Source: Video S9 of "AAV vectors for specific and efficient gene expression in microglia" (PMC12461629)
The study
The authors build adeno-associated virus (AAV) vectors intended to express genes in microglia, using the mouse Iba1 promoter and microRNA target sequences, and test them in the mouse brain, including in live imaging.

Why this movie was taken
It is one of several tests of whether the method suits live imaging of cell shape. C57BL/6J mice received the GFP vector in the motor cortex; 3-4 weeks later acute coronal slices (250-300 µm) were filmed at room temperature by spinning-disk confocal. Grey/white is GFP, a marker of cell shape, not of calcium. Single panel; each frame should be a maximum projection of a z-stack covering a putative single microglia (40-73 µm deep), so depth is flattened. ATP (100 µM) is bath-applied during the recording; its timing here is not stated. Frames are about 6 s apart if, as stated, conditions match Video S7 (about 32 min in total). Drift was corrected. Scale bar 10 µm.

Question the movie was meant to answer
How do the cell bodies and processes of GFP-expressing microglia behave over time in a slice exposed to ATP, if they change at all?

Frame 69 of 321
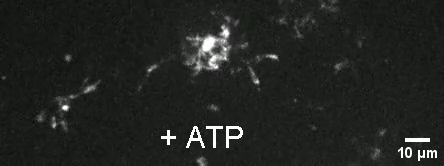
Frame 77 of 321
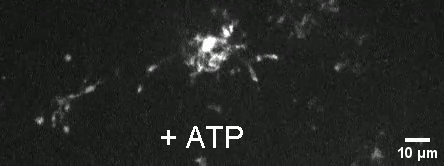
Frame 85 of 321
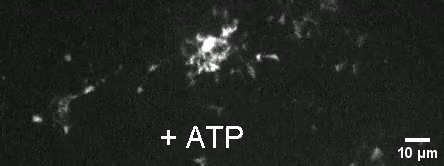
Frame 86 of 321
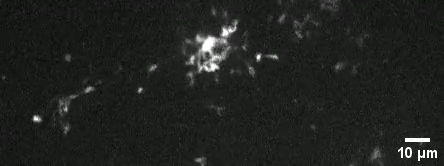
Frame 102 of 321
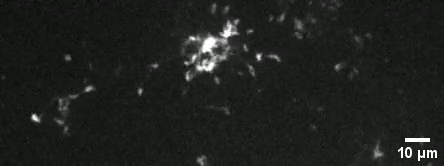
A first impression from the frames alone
A disconnected patch elongates about threefold during the response, then snaps back to its original place and shape. Seen: the patch is compact (about 4 µm) through frame 58, widens by frame 65, and becomes a thin strand with a brighter leading end. That end moves roughly 4 µm between frames 74 and 101 (about 1.4 µm/min if frames are 6 s apart), and the whole strand reaches about 12-13 µm by frame 108. The leading end is still visible at frame 120 and gone by frame 129, leaving a compact patch at the starting position that persists to frame 321. The notes record the elongation but not the return. Inference: it may be the tip of a process entering the imaged volume from another depth, with a stable anchor from which it extends reversibly. It offers a simple readout, free of the crowded cell body, of both response onset and reversal.

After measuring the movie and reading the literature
One isolated microglial tip stretches, retracts after ATP
In one movie, one of eight small separate-looking pieces of labelled microglia more than doubles in length during and just after an ATP pulse and then mostly retracts within about two minutes, which fits the known transient outgrowth of microglial processes but, with no vehicle control, is not proved to be caused by ATP.

What is untested comes first: there is no z-stack and no vehicle control, so neither the parent cell nor causation by ATP can be established. What follows is one event in one patch.

About 15 µm below the bright cell's lower lobe lies a GFP patch with no visible connection to it. The first reader saw it stretch threefold and snap back. The stretch is real. Length rises from 4.2 to 9.7 µm while the left edge stays fixed, and the tip advances at 1.34 µm/min until about frame 106. The factor is 2.3-2.5 at four thresholds, not three. The retreat is not a snap, because it runs at 1.37 µm/min; nor is it complete, because the edge stays about 1.7 µm out for most of the remaining movie. A static spot rules out drift and focus.

The strongest caution is the count. Of eight isolated objects measured in the same way, only this one at least doubled during the response; two were shorter, and one lengthened comparably much later, with no ATP on the label. Detached pieces in the basal movies also vary, up to about 1.8-fold. The patch is therefore not a representative reporter. In favour of an ATP response, it is steady before frame 54 and after about frame 150, and its peak and recovery coincide with the shape change of the central and left-hand cells.

The best reading is a process tip or short segment making ordinary transient outgrowth. Its signal grows by no more than about 30% and its base dims as the tip brightens, suggesting redistribution in a resident process; that is inference.

One of three ATP movies, mmc8, has the same anchored form: tip signal rises about tenfold and returns to baseline while the anchor persists. In mmc9 three of three hand-picked sites rise, and two return fully. mmc7 shows transient profiles in a single plane.

The paper reports delayed ATP-induced elongation for these videos. I opened Figure S5 and Figure 6: S5B shows transient examples from other cells, Figure 6 shows calcium, and neither plots process length. The nearest paper I opened, PMC4634193, gives 1.30 µm/min out and 1.38 µm/min back in control slices. Transient ATP-mediated outgrowth is the title claim of Dissing-Olesen 2014, which was not accessible. What is left as new is an incomplete return in a single tip, which is weak. The finding is ordinary, and the 'snap back' should be dropped.

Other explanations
1. Spontaneous surveillance motility that coincides with ATP (0.12). For: basal movies show length changes and object (312,127) lengthens late. Against: this patch makes no comparable excursion in frames 1-58 or 160-321 (5th-95th percentile 4.5-6.5 µm after frame 151), and its timing matches two cells.
2. A process from another depth moving into the projected volume (0.05 alone; about 0.2 as a contributor). For: single-plane mmc7 shows profiles arriving after ATP, as the authors say. Against: the base is there before and after with a fixed left edge.
3. A detached fragment responding by itself (0.02). Not excluded without z-stacks; nothing supports it.
4. Drift, focus or contrast change (0.01). Against: static spot constant; one end moves, with a brief fork.

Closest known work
Nearest opened: PMC4634193. Same: in slices, elongation towards a purinergic-agonist pipette averages 1.30 µm/min and retraction has a median of 1.38 µm/min in controls, not statistically different; some processes stop and retract. Our +1.34 and -1.37 µm/min agree. Differs: focal agonist, hippocampus, no pulse-and-return of one tip.
PMC5380357 (opened): added ATP re-orients processes towards the slice surface by 60 min; cites Dissing-Olesen 2014 for outgrowth after shorter, higher ATP. Differs: endpoint, reversal not followed.
PMC13296839 (opened): ATP pipette, near processes extend while far ones retract. Differs: reversal in space, not time.
PMC4379915 (opened): focal ATP evokes extension; reversal not in the passages read.
PMC6802598 (Dissing-Olesen 2014, '...triggers transient ATP-mediated microglial process outgrowth'): tried, not open; known by title and citation only.
PMC5783715: opened, search words not matched.
Left as new: only the incomplete return of one tip to its anchor, n = 1.

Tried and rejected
Bridge to the central cell: none above regional scatter. Drift/focus: rejected with a static spot. A control box near (340,90) missed its object through a coordinate error of mine; it was re-measured at (337,67). The upper-right process box was unusable because it also took in other cell parts and the metric was flat. The left-arm lengths in a check may be affected by the strand breaking or leaving the box. The mmc8 length metric failed after frame 126 and was replaced by fixed-site intensity. Components with length 0 in the basal scan were ignored.

